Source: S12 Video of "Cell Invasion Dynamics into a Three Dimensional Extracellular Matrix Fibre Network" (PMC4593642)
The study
The authors build a computational model of how cells and their filopodia (thin protrusions) enter a 3D network of collagen fibres, and compare it with films of human umbilical vein endothelial cells (HUVECs) in collagen I gels inside microfluidic devices. The medium contained VEGF and S1P.

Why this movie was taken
To follow a filopodium and a spot on a nearby collagen fibre together over time. Green is GFP in the cell; grey-white is collagen fibres, seen by reflected confocal light. The blue sphere marks the monitored fibre location; the thin coloured line beside it appears to be its track, coloured by the time bar at lower right. Single panel, 3D confocal images collapsed into one view. The caption says background fibre images were eliminated, yet many fibres are visible. About 30 frames, roughly 2 min apart, over about 60 min; clock at lower left. Scale bar 2 µm. The gel pH for this movie is not stated.

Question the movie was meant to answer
How do the filopodium and the marked fibre location move over time, and are their movements related?

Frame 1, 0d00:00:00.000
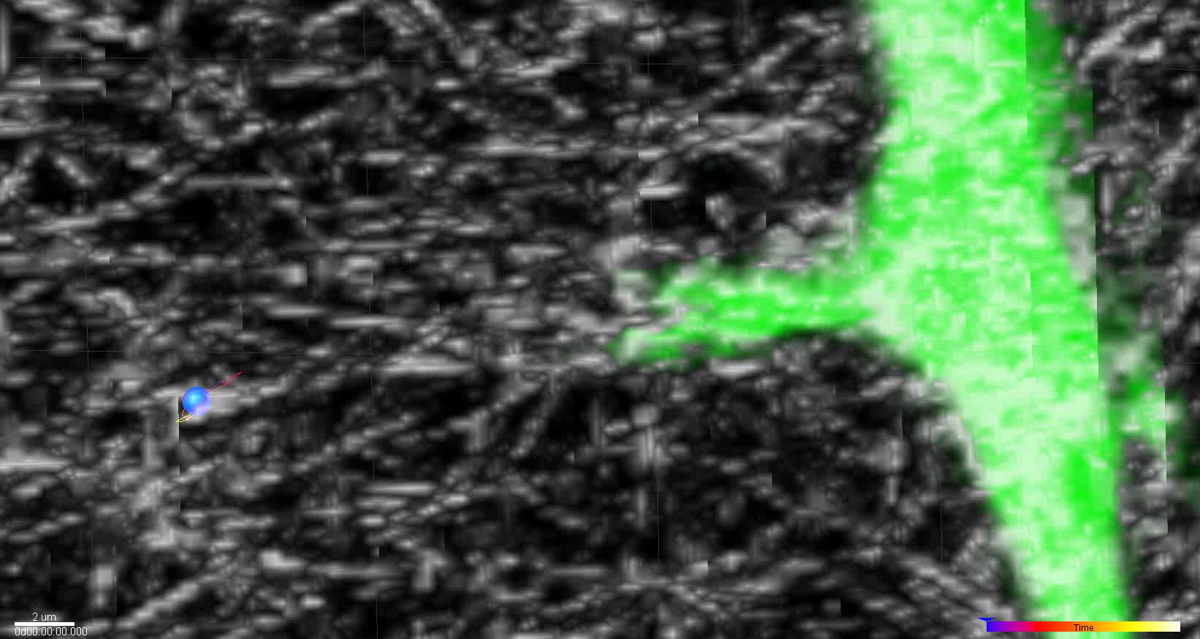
An endothelial cell is already invading collagen I as a tapering trunk, and a side process from that trunk has begun to explore the matrix. The wider-field film of the same cell (S11 Video) shows that the broad GFP-filled structure here is part of a trunk more than 50 µm long, running from a larger GFP-filled mass to a narrow tip, rather than a whole cell body. The side process is about 8 µm long and ends in an uneven, forked tip among the fibres. At 2–3 µm wide it is stouter than a classic single filopodium, although blur and the collapsed depth may thicken it; it could be a bundle or a young branch.

In such cells, VEGF and S1P signalling promotes actin-driven protrusion. Integrins at the tip can grip collagen, and actomyosin behind them can pull on it. Whether the tip advances or retracts depends on the balance between actin polymerization, adhesion, contractility and fibre stiffness. Neither actin nor adhesions are labelled here, so force must be inferred from fibre movement.

The marked collagen site lies about 14 µm beyond the tip, well out of contact. Any pull would have to travel through the network, perhaps along the oblique fibres between them. The drawn track suggests the site will shift by a micron or two, first toward the cell, but one frame cannot show motion or its cause. The test is whether fibre displacement follows the protrusion's behaviour or merely reflects gel drift.

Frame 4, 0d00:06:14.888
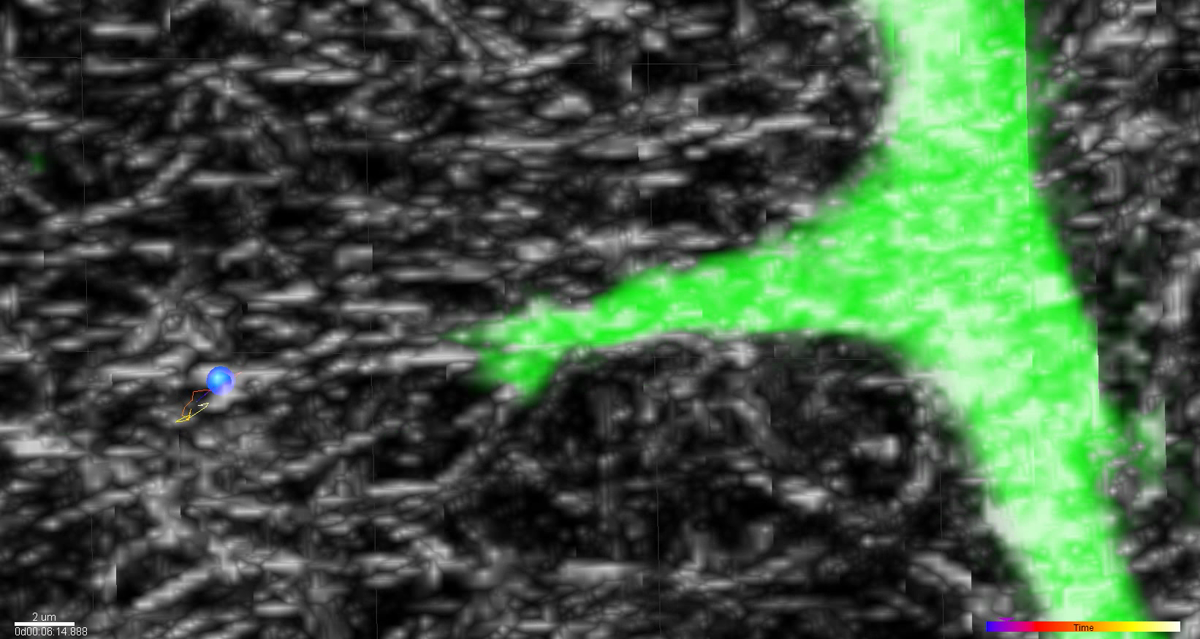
The endothelial process is advancing and gaining cytoplasm, so it now looks more like a growing branch than a filopodium. Its tip moved about 4–5 µm farther into the collagen in the first two minutes, then stalled, ending roughly 5 µm beyond its start. Meanwhile the GFP-filled shaft thickened and its base spread into a funnel. This probably reflects fast actin-driven extension followed by cytoplasm filling the shaft. The tip remains irregular, now with a short side lobe, perhaps a second foothold among the fibres.

The marked collagen site moved about 1 µm toward the cell, with a slight reversal midway, and its gap to the tip fell from about 14 to 8 µm. Extension and inward fibre movement can coexist if adhesions pull collagen rearward while actin pushes the membrane forward. The fibres lying between the site and the process shifted the same way by about 0.6 µm, while fibres well above and below them moved no more than about 0.2 µm. The displacement is therefore local to the line of the process, as expected for traction carried along connected fibres, and uniform gel drift is a poor explanation. Force itself is still not measured.

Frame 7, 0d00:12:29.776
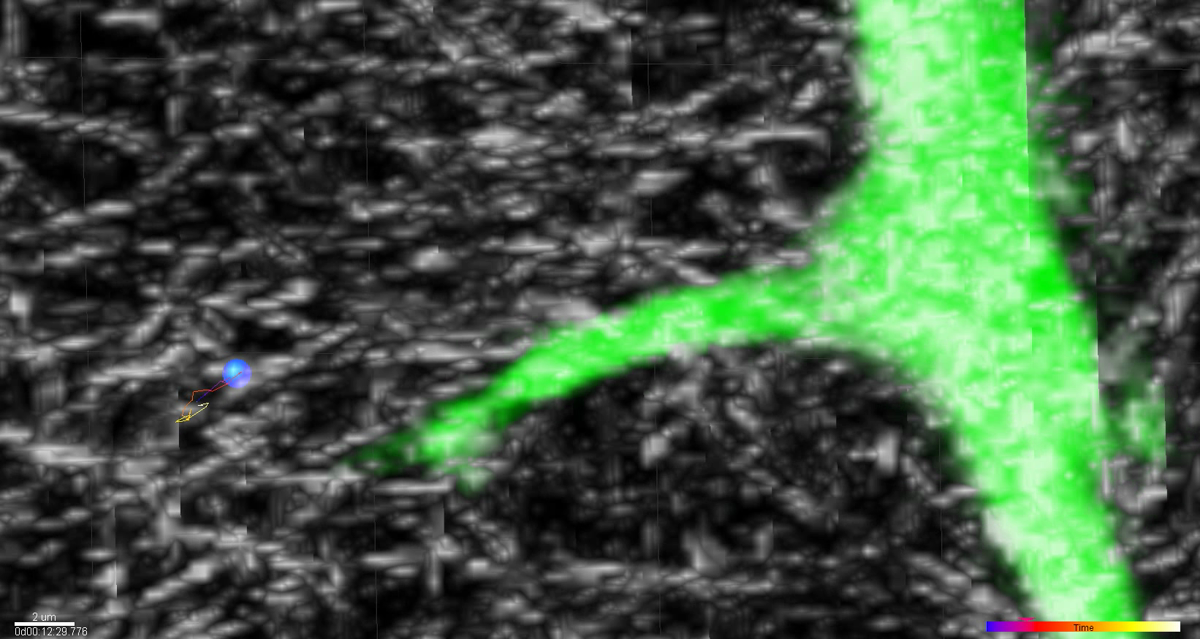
The endothelial process is steering by choosing between its two tip prongs. The straight prong withdrew while the side lobe took over, then advanced about 5 µm, mostly after 8 minutes, bending the shaft around a fibre-poor pocket. In the single-slice film of the same event (S2 Video), the lobe's tip sits on an oblique fibre as it takes over, which supports the foothold idea: probably actin assembly and integrin adhesion were favoured along that fibre, though contact guidance is inferred. The shaft also narrowed near its base, to about 2 µm, so the earlier filling has partly reversed; cytoplasm may have been redistributed into the added length, or contractility may have squeezed it back.

The marked collagen site barely moved while the new tip made its first large advance, then shifted about 0.6 µm toward the cell as the tip extended again into a fainter, tapered end. Collagen immediately around it moved only about 0.15 µm in that last step, so part of the jump is probably tracking jitter. The gap is now about 5 µm. The shift points toward the shaft and trunk rather than the tip, so a direct tip pull is unlikely. The fibres along the line of the process stay displaced by about 0.8 µm while fibres far above hold within about 0.2 µm, which favours indirect traction held in the network over gel drift.

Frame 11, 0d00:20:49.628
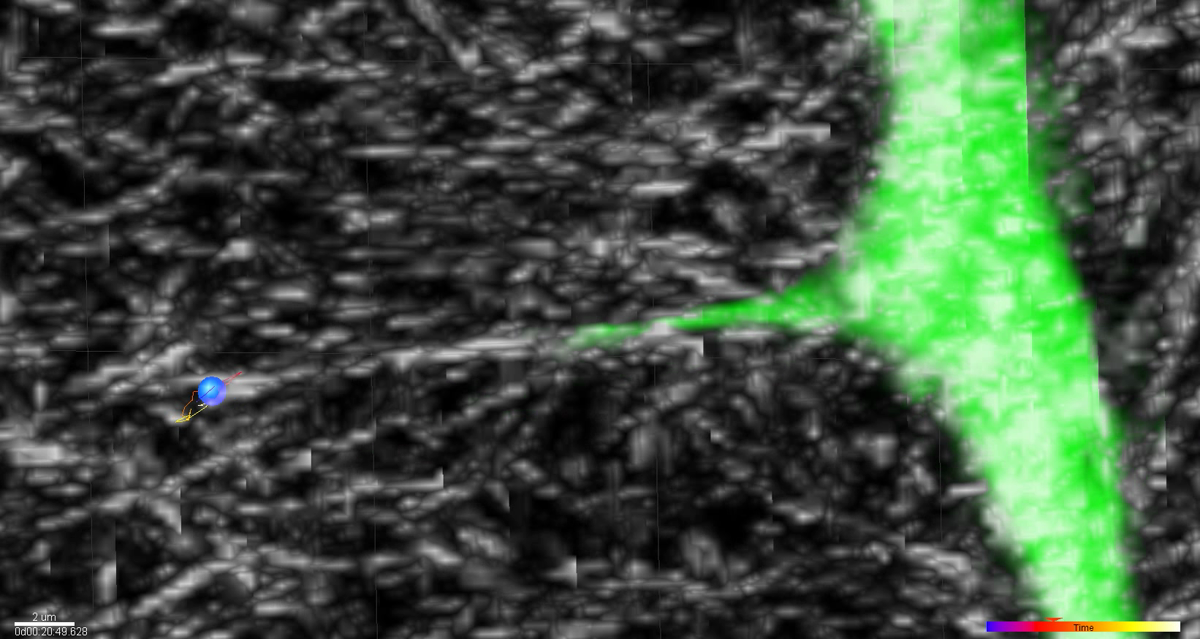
The endothelial process has abandoned its advance and is retracting, in stages. Its faint tip first gained another 1–2 µm by about 15 minutes. The distal shaft then thinned over about four minutes while its visible end receded by some 4 µm, and finally it shortened by another 5–6 µm in a single two-minute step. The remnant is a tapered thread under 1 µm wide and about 9 µm long. Thinning before the main shortening suggests that cytoplasm drained toward the trunk before the last tip adhesions let go; an even thinner tether could be too dim to see. The shaft also swung off its curved path and straightened along a strand of fibres, as expected if it had lost its lower foothold.

The marked collagen site held still during the last extension, then moved about 1 µm away from the cell during withdrawal. Fibres along the line of the process moved out by about 0.5 µm, spread over several minutes rather than confined to the fast step, and fibres well above did not share this movement. In other HUVEC sprouts in collagen, a process that retracts by pulling draws the matrix inward, whereas a relaxing one lets it move away (PMC6946139). The outward movement here therefore fits falling traction, through weakened adhesion or relaxed contractility, better than a stronger pull; force is not measured, and local rearrangement remains possible.

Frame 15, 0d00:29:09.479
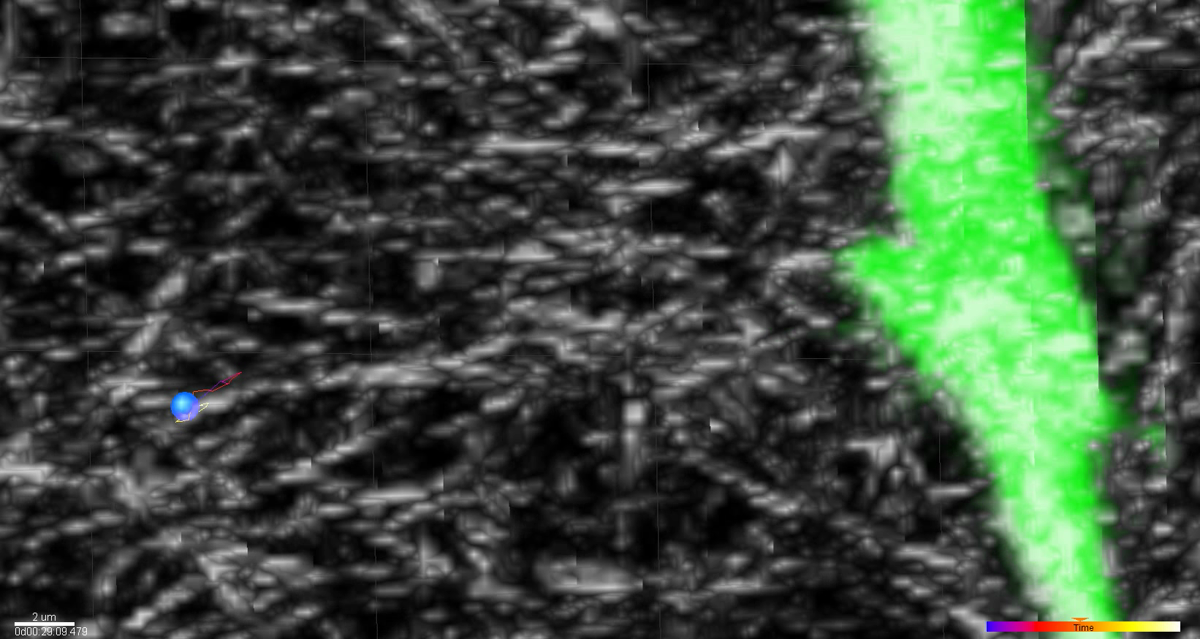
The endothelial cell has dismantled the old protrusion and started a new one. The thread dimmed first, then its clearly visible part shortened by some 4–6 µm between about 23 and 25 minutes. By 27 minutes a small GFP patch sat just off the flank, probably on a tether too thin to see, though a shed fragment is possible; only a trace remains now. The funnel at its root collapsed into the trunk as well. In the last two minutes a blunt lobe about 2 µm long emerged slightly beside the old root. This suggests that the cell can still restart protrusion locally, probably through fresh Rac- and Arp2/3-driven actin assembly.

The marked collagen site moved another 1 µm outward, about half of it during the fast shortening. Fibres along the old line of the process moved out by about 0.9 µm, fibres below by about half as much, and fibres well above by less than 0.2 µm. That graded pattern strengthens the case for released traction over uniform drift. The movement continued after the thread had largely gone, fitting slow viscoelastic relaxation, though local gel rearrangement remains possible.

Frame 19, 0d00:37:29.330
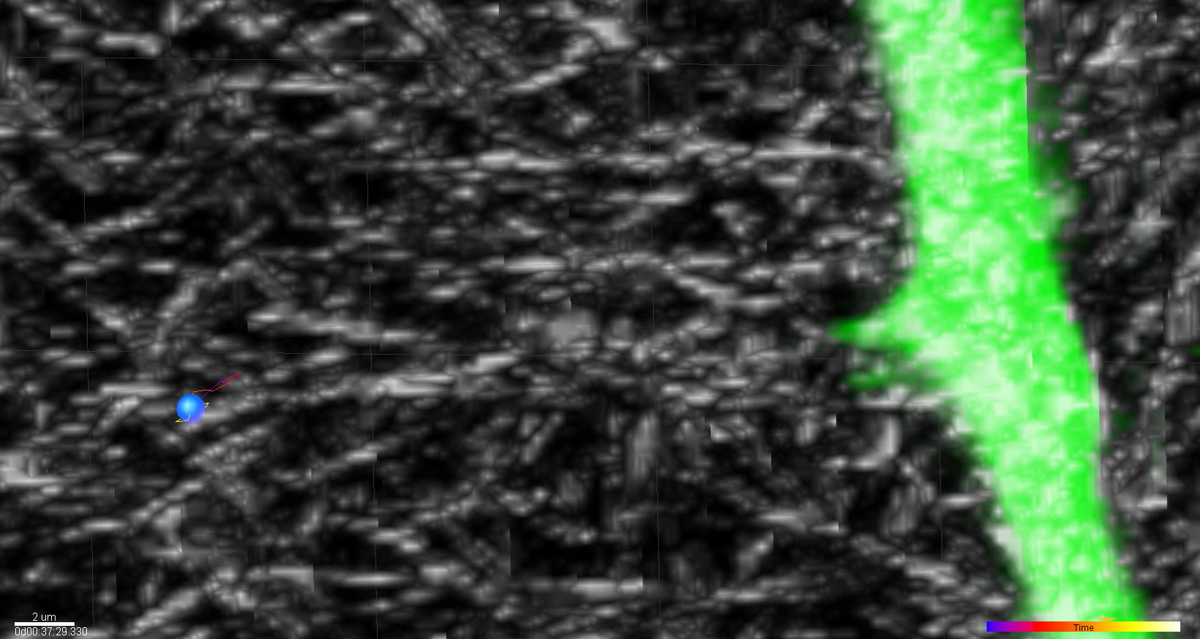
The endothelial cell is still sampling the matrix: it withdrew the blunt lobe and replaced it with finer spikes nearby. The lobe lost about 1–1.5 µm over the first four minutes, so the restart described last time was only a brief probe. A faint GFP wisp then appeared just off the flank. By 35 minutes a pointed spike stood there, about 2.5 µm along the flank from the old lobe tip, and a shorter one joined it by 37 minutes. The spikes share a broad base among near-parallel fibres, so local fibre contacts may favour this site. Bundled actin, perhaps built by formins or Ena/VASP, probably drives them, though a branched base could feed both.

The marked collagen site has stopped recoiling. It wandered by about 0.3–0.4 µm at a time and ended only about 0.2 µm from where it began. Fibres across the field, including those far above the site, also shifted by roughly 0.4–0.8 µm together by 33 minutes, so the early part of this wandering is best read as common gel or stage drift. With the spikes more than 20 µm away, renewed pulling cannot be claimed. The loss of a directed outward movement fits relaxation being nearly complete once the old protrusion had gone.

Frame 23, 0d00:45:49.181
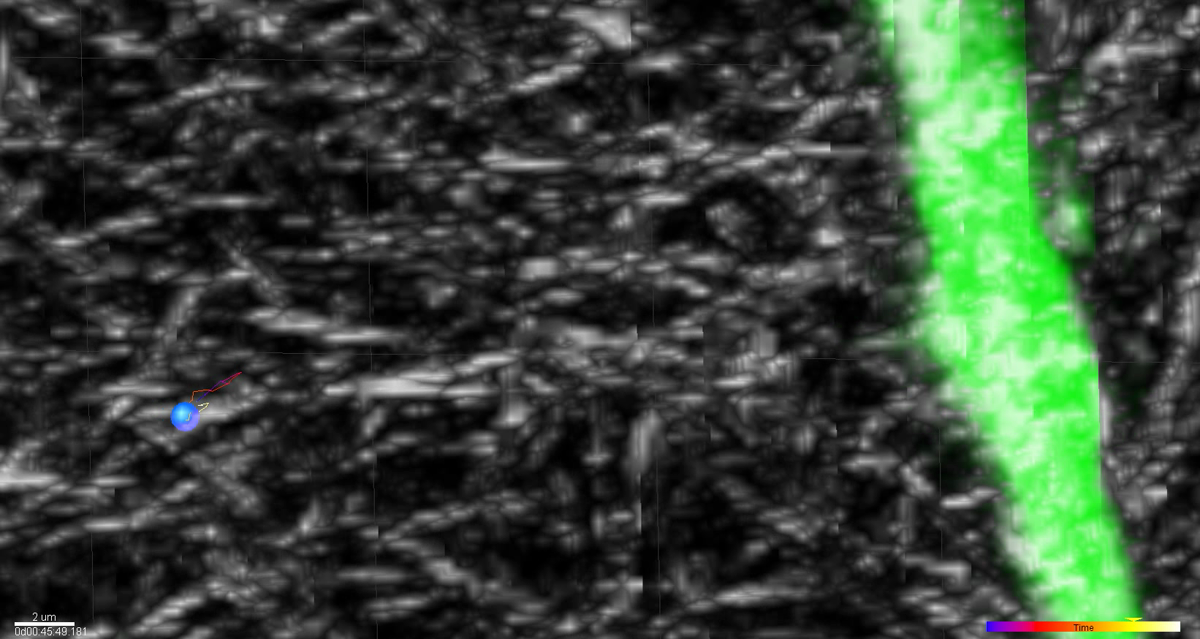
The endothelial cell is withdrawing its spikes in sequence instead of building one into a new branch, and the trunk itself has begun to thin. The shorter spike was gone by 39 minutes while the longer one held its reach on a broad triangular base. Its GFP then faded to a faint wisp by 43 minutes, and the base flattened last. As in the earlier retraction, the thin end lost visible cytoplasm before the base collapsed, probably because actin assembly or adhesion failed to outlast contractility.

Meanwhile the opposite flank put out lobes that broadened for about four minutes and then mostly receded, leaving a small patch. As they receded, in the last two minutes, the spike-bearing flank also drew in by about 0.4–0.9 µm along much of its visible length, so the trunk lost roughly a micron or more of width, though straight image seams cut the opposite edge. Loss on both sides suggests that cytoplasm moved elsewhere along the trunk or that contractility rose, rather than a purely local event at the spike.

The marked collagen site drifted about 0.6 µm outward by 43 minutes, then returned roughly half that distance as the last spike vanished. Collagen around it crept outward by only about 0.2 µm and did not reverse with it, so the return is mainly tracking error and cannot be tied to the spike.

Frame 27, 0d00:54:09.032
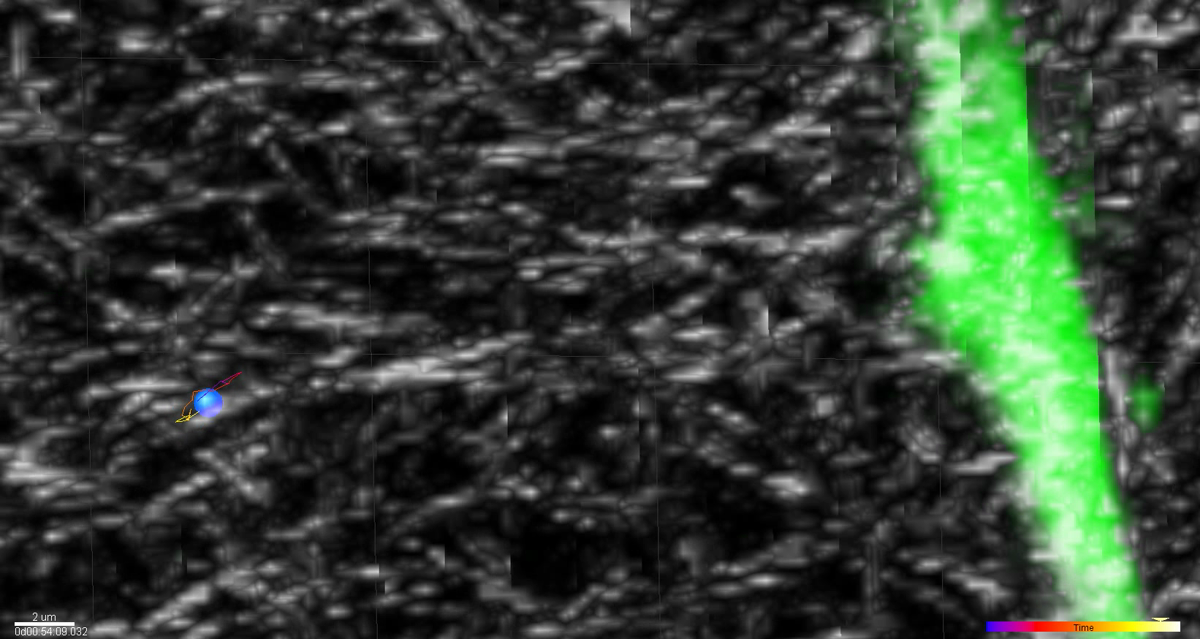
The endothelial cell has run one more full protrusion cycle, again without committing to a branch, while its trunk keeps thinning. By 48 minutes two fine spikes had emerged, a faint one at the old probing site and a stronger one about 2 µm along the flank. The stronger grew in two minutes into a stout process about 3 µm long, while the fainter one was lost. The process then broadened with little change in reach, and by 54 minutes only a blunt shoulder remained. Cytoplasm probably followed a bundled-actin spike, before contractility outweighed assembly and adhesion. A faint patch off the opposite flank could be another probe. Below the shoulder, the flank meanwhile drew in by about another micron.

Fibres beside the trunk moved with it: on either side of the probing site they crept about 1 µm along the trunk toward its thicker end and shifted toward its flank, while fibres some 20 µm away moved only a few tenths of a micron. In the wider-field film (S11 Video) the trunk's far tip also withdraws over the hour. Matrix still attached to a shortening, thinning trunk would move this way, so these fibres probably follow the trunk rather than the short process.

The marked collagen site appeared to jump about 0.8 µm toward the cell as the process broadened, but collagen around it moved less than 0.1 µm in that step. The jump is therefore probably a tracking error, and no link to this process can be claimed.

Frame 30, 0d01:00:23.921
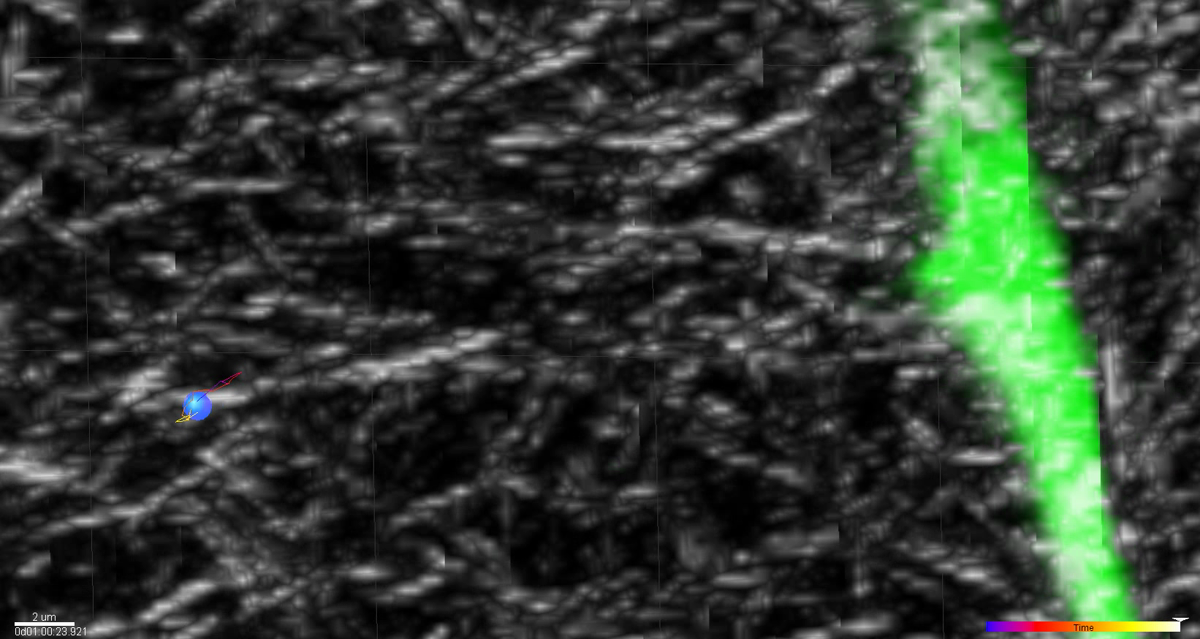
The endothelial cell ends the hour still probing from the same flank, with no lasting branch and a much slimmer trunk. By 56 minutes a faint GFP wisp had reached about 1.5 µm off the blunt shoulder. It then faded while the shoulder sharpened into a stubby lobe, which drew back slightly by the end. The shoulder therefore remained a site of renewed protrusion, probably because actin assembly restarted there but adhesions did not mature enough to resist contractility. The patch off the opposite flank grew for about four minutes and then vanished, which supports a transient probe, though its connection to the trunk is not visible. The trunk below the shoulder is now only about 2–3 µm wide, and its GFP has dimmed toward the thicker end, so cytoplasm is probably leaving this stretch, although movement in depth could contribute.

The marked collagen site crept about 0.4 µm away from the cell, over half of it as the wisp appeared, which is opposite to what a new pull would produce and barely above jitter. Across the movie, only the first long branch was accompanied by an inward shift of both the site and its neighbouring fibres, followed by outward recoil. That timing fits traction through the network, but one process in one cell cannot exclude gel rearrangement.

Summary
An endothelial cell invades collagen by pushing out actin-driven protrusions, gripping fibres through integrins and pulling with actomyosin. Here only GFP-filled cytoplasm and fibres are visible, so these molecular roles come from other work. The wider-field film of the same cell shows that the broad GFP structure is a long, tapering invading trunk. At 0 min a side process about 8 µm long already reached from it into the gel. By 6 min it had lengthened by about 5 µm and thickened. By 12 min one tip prong had withdrawn while the other advanced, bending the process around a fibre-poor pocket. After a little more extension, the distal shaft thinned and its visible end receded by about 4 µm, then shortened another 5–6 µm in one two-minute step, by about 21 min. The long process and its broad root had almost gone by 29 min.

From 27 to 60 min the cell kept probing with short lobes and spikes, none lasting, and from about 44 min the trunk itself thinned. Probably adhesions failed to mature enough to resist contractility. The marked collagen site moved about 1.6 µm toward the cell by 12 min, recoiled by 29 min, then shifted less than 1 µm at a time.

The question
The movie shows both movements, and for the first long process it supports a link between them. While that process extended (0–12 min), the marked site moved inward, and fibres along the line between them moved inward by about 0.8 µm. During withdrawal (about 15–29 min) the site moved about 2 µm outward, ending about 0.4 µm beyond its starting point, and the fibres along that line also moved back. Fibres far above stayed within about 0.2 µm, so uniform gel drift does not explain the pattern. The near-reversal suggests largely elastic loading and release of connected fibres. In other HUVEC sprouts, matrix moves away when a retracting process relaxes and inward when it retracts by pulling (PMC6946139), so this withdrawal probably involved falling traction.

The link has limits. The site barely moved during the second prong's first large advance. The later process, about 3 µm long at 50 min, had no detectable effect on collagen around the site; the marked point's own jump then is probably tracking error. The visible tip stayed several micrometres away, force was not measured, and one process in one cell cannot exclude gel rearrangement.

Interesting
1. The process thinned before its main shortening, and later spikes faded before their bases flattened. Cytoplasm may drain before adhesions release, leaving a thin tether. I am moderately sure, since dim tips could escape detection. A membrane marker with labelled actin and paxillin, imaged faster, would test this.

2. The side prong won and curved around a fibre-poor pocket, and in the single-slice film its tip sat on an oblique fibre. Fibre contacts may therefore select which tip survives. I have low to moderate confidence from one event. Tracking many forked tips in aligned and random gels, with integrin β1 blocked, would test it.

3. The trunk narrowed late without forming a lasting branch: near the middle of the view it was about 6 µm wide at 44 min but 3–4 µm at 60 min, starting with inward movement of both edges. Fibres beside it crept about 1 µm toward its thicker end, far more than distant fibres, and the wider-field film shows its tip withdrawing by several micrometres over the hour. The whole trunk may be retracting and carrying attached matrix with it. My confidence is moderate for narrowing and low for its cause, because movement in depth, saturated GFP and cropping at the image seams limit the measurement. Whole-cell volume imaging with a membrane marker, with and without ROCK inhibition, would test it.

